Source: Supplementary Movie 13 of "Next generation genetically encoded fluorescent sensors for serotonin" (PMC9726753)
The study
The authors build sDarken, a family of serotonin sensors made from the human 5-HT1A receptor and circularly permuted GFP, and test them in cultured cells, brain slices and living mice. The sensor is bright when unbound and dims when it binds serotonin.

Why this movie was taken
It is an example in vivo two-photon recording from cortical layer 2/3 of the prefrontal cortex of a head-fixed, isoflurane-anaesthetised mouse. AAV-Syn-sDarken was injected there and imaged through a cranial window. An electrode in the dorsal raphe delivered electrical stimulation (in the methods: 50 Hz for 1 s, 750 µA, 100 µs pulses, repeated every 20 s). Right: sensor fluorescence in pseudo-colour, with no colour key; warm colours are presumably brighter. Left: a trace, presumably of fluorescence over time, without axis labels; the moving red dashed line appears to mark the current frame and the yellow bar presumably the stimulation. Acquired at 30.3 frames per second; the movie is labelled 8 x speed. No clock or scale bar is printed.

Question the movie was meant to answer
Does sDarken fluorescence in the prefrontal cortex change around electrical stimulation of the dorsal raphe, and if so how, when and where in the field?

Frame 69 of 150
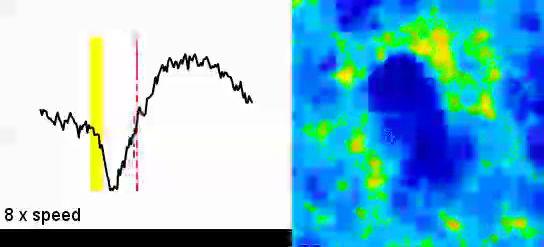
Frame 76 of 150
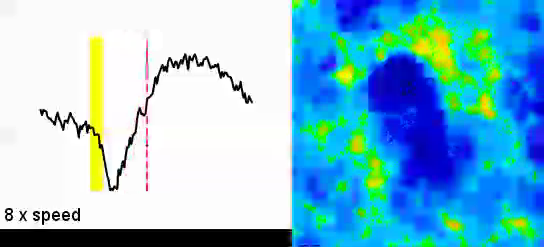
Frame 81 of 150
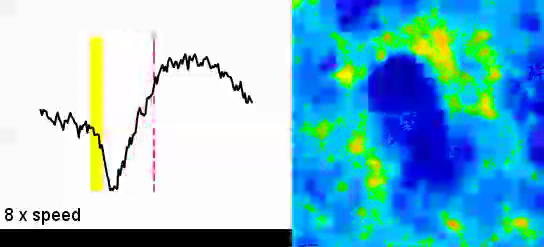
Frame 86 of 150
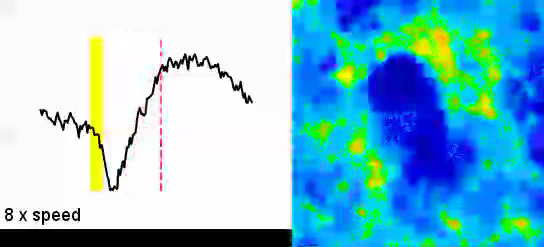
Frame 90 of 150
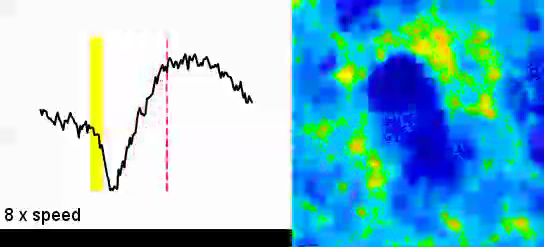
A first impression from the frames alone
SDarken overshoots its pre-stimulus level by at least one dip's depth, for much longer than the dip lasts. Seen: after the post-stimulus dip the trace passes every earlier level by frame 76, crests around frames 90-121 and is still raised at frame 150. The field-averaged neuropil follows the same course. Established: clearing evoked serotonin from a sensor that dims when bound can only return fluorescence to its previous level. Inference: a second process must act. Serotonin tone may fall below its earlier level after autoreceptor silencing of the raphe, which would need large resting occupancy of the sensor. Less blood above the plane, a focus shift or a pH effect on cpGFP are equally open. Electrical stimulation also recruits non-serotonergic raphe cells and glutamate co-release, so the slow phase need not be serotonergic.

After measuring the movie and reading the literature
Serotonin sensor brightens above baseline after its dip
After a one-second shock to the serotonin centre of an anaesthetised mouse, the cortical serotonin sensor dims for about two seconds and then stays brighter than before for roughly ten seconds, which the authors already plot and discuss; its cause is untested, and without a non-sensing control a change in blood flow cannot be told from a fall in serotonin.

The cause of this signal cannot be tested here: there is no vessel, red channel or non-binding sensor, and video compression ruins the dark cell as a reference. What can be tested is whether the signal exists, and it does.

sDarken dims when serotonin binds and can only recover when it clears. In this movie the prefrontal sensor dims after a one-second raphe stimulus, recovers, and brightens past its starting level. In the printed trace that second phase is about as tall as the dip is deep (65 against 68 px, so slightly short of the 'at least' claimed) and about four times as wide (88 against 21 px). In the tissue it passes every earlier level from frame 76 and peaks near frame 103 at about 20 baseline standard deviations. It survives in freshly coded frames alone and covers 94% of 278 neuropil blocks, against 44% in a baseline null. There is no lateral shift or loss of fine detail.

It is not new. The Results describe a prolonged increase before return to baseline. Fig. 5g,h shows it in 9 of 9 trials and 3 of 3 mice, and the Discussion attributes it most likely to raphe autoinhibition. A referee found it puzzling and asked for drug controls that were not done. The movie stops before the signal returns; the figure shows that it does.

The first reader's logic is sound: clearance alone cannot overshoot, and HEK washout does not. A second process is needed. Lowered serotonin would require resting sensor occupancy, unmeasured. The slice contrast removes raphe feedback and blood flow together.

Blood volume is a serious rival. GFP in layer 2/3 brightens when vessels constrict; serotonin sensors in barrel cortex gave a fast drop and delayed rise, with the drop matched by GFP; raphe serotonin stimulation under anaesthesia lowers prefrontal blood volume. In 1 of 3 mice the rise comes with almost no dip. Against it: two crest frames fit an added offset rather than a gain, the GFP match is not stated for the delayed rise, and published blood volume falls during 20 s trains and then rebounds, which would darken the late image.

I put haemodynamic at 40%, lowered serotonin at 38%, mixture 10%, other 12%. A confirmed, already published observation with an under-discussed confound.

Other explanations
Serotonin falls below resting level (autoreceptor silencing or depletion), 38%. For: expected autoinhibition; slices show only the dip (Fig. 5c), but slicing removes blood flow too. A field-wide rise suits volume transmission. Against: needs resting sensor occupancy, unmeasured (Kd 127 nM, Fig. 1g); 1 of 3 mice has the rise with almost no dip; reviewer 2 judged autoinhibition unsupported in the first version, though satisfied after revision.
Mixture of both, 10%: would explain variable dip and rise between mice; no test.
Focus or tissue movement, 5%: no lateral shift or contrast loss; axial shift untested.
pH at the cpGFP, 4%: authors report no significant effect of extracellular pH 6.8-7.4 in HEK cells; intracellular pH in vivo untested.
Intrinsic sensor rebound, 1%: HEK washout shows no overshoot, over slower times than here.
Detrending, filtering or z-scoring, 1%: the rise is in images and single trials, but raw data are not available to check.
Video codec or display scaling, 1%: see the freshly coded frames.

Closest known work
Nearest: PMC9726753, the source (opened, checks, figures): same observation, same preparation, read as serotonin. Nothing is left as new in the observation; only the untested blood-flow reading is not in the parts I read.
PMC10853926 (opened): two-photon GRAB 5-HT in mouse barrel cortex; fast drop then delayed increase, drop matched in GFP; advises optical controls. Differs: whisker stimulus, awake, turn-on sensors; cites sDarken but does not discuss its overshoot in the text read.
PMC12119086 (opened): GFP haemodynamic signals in layer 2/3 of V1 and ACC; no GRAB-5HT1.0 response that haemodynamics could not explain. Differs: awake, no raphe stimulation.
PMC6341094 (opened): raphe serotonin photostimulation under anaesthesia lowers mPFC blood volume, then rebound overshoot. Differs: fMRI, 20 s trains.
PMC11099070 (opened): raphe serotonin activation under isoflurane gives negative cortical BOLD. Differs: fMRI, 20 s activation.
PMC8122087 (psychLight2) and PMC8544647 (GRAB5-HT1.0): tried, not in the open collection, unread.

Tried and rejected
Standard jet scale for decoding: poor match (median distance 13, 90th percentile 86), replaced by a hue index. First trace digitisations caught text and cursor; redone in a check. Dark cell core as non-sensor control: no consistent course, no conclusion. Dip and crest maps as a test of separate origins: partial r=-0.15, uninformative. Multiplicative scaling as evidence for occlusion: withdrawn, because block correlations and freshly coded frames disagree. Carry-over: rejected because trial 1 in Fig. 5g shows the rise. Focus or drift: not found.

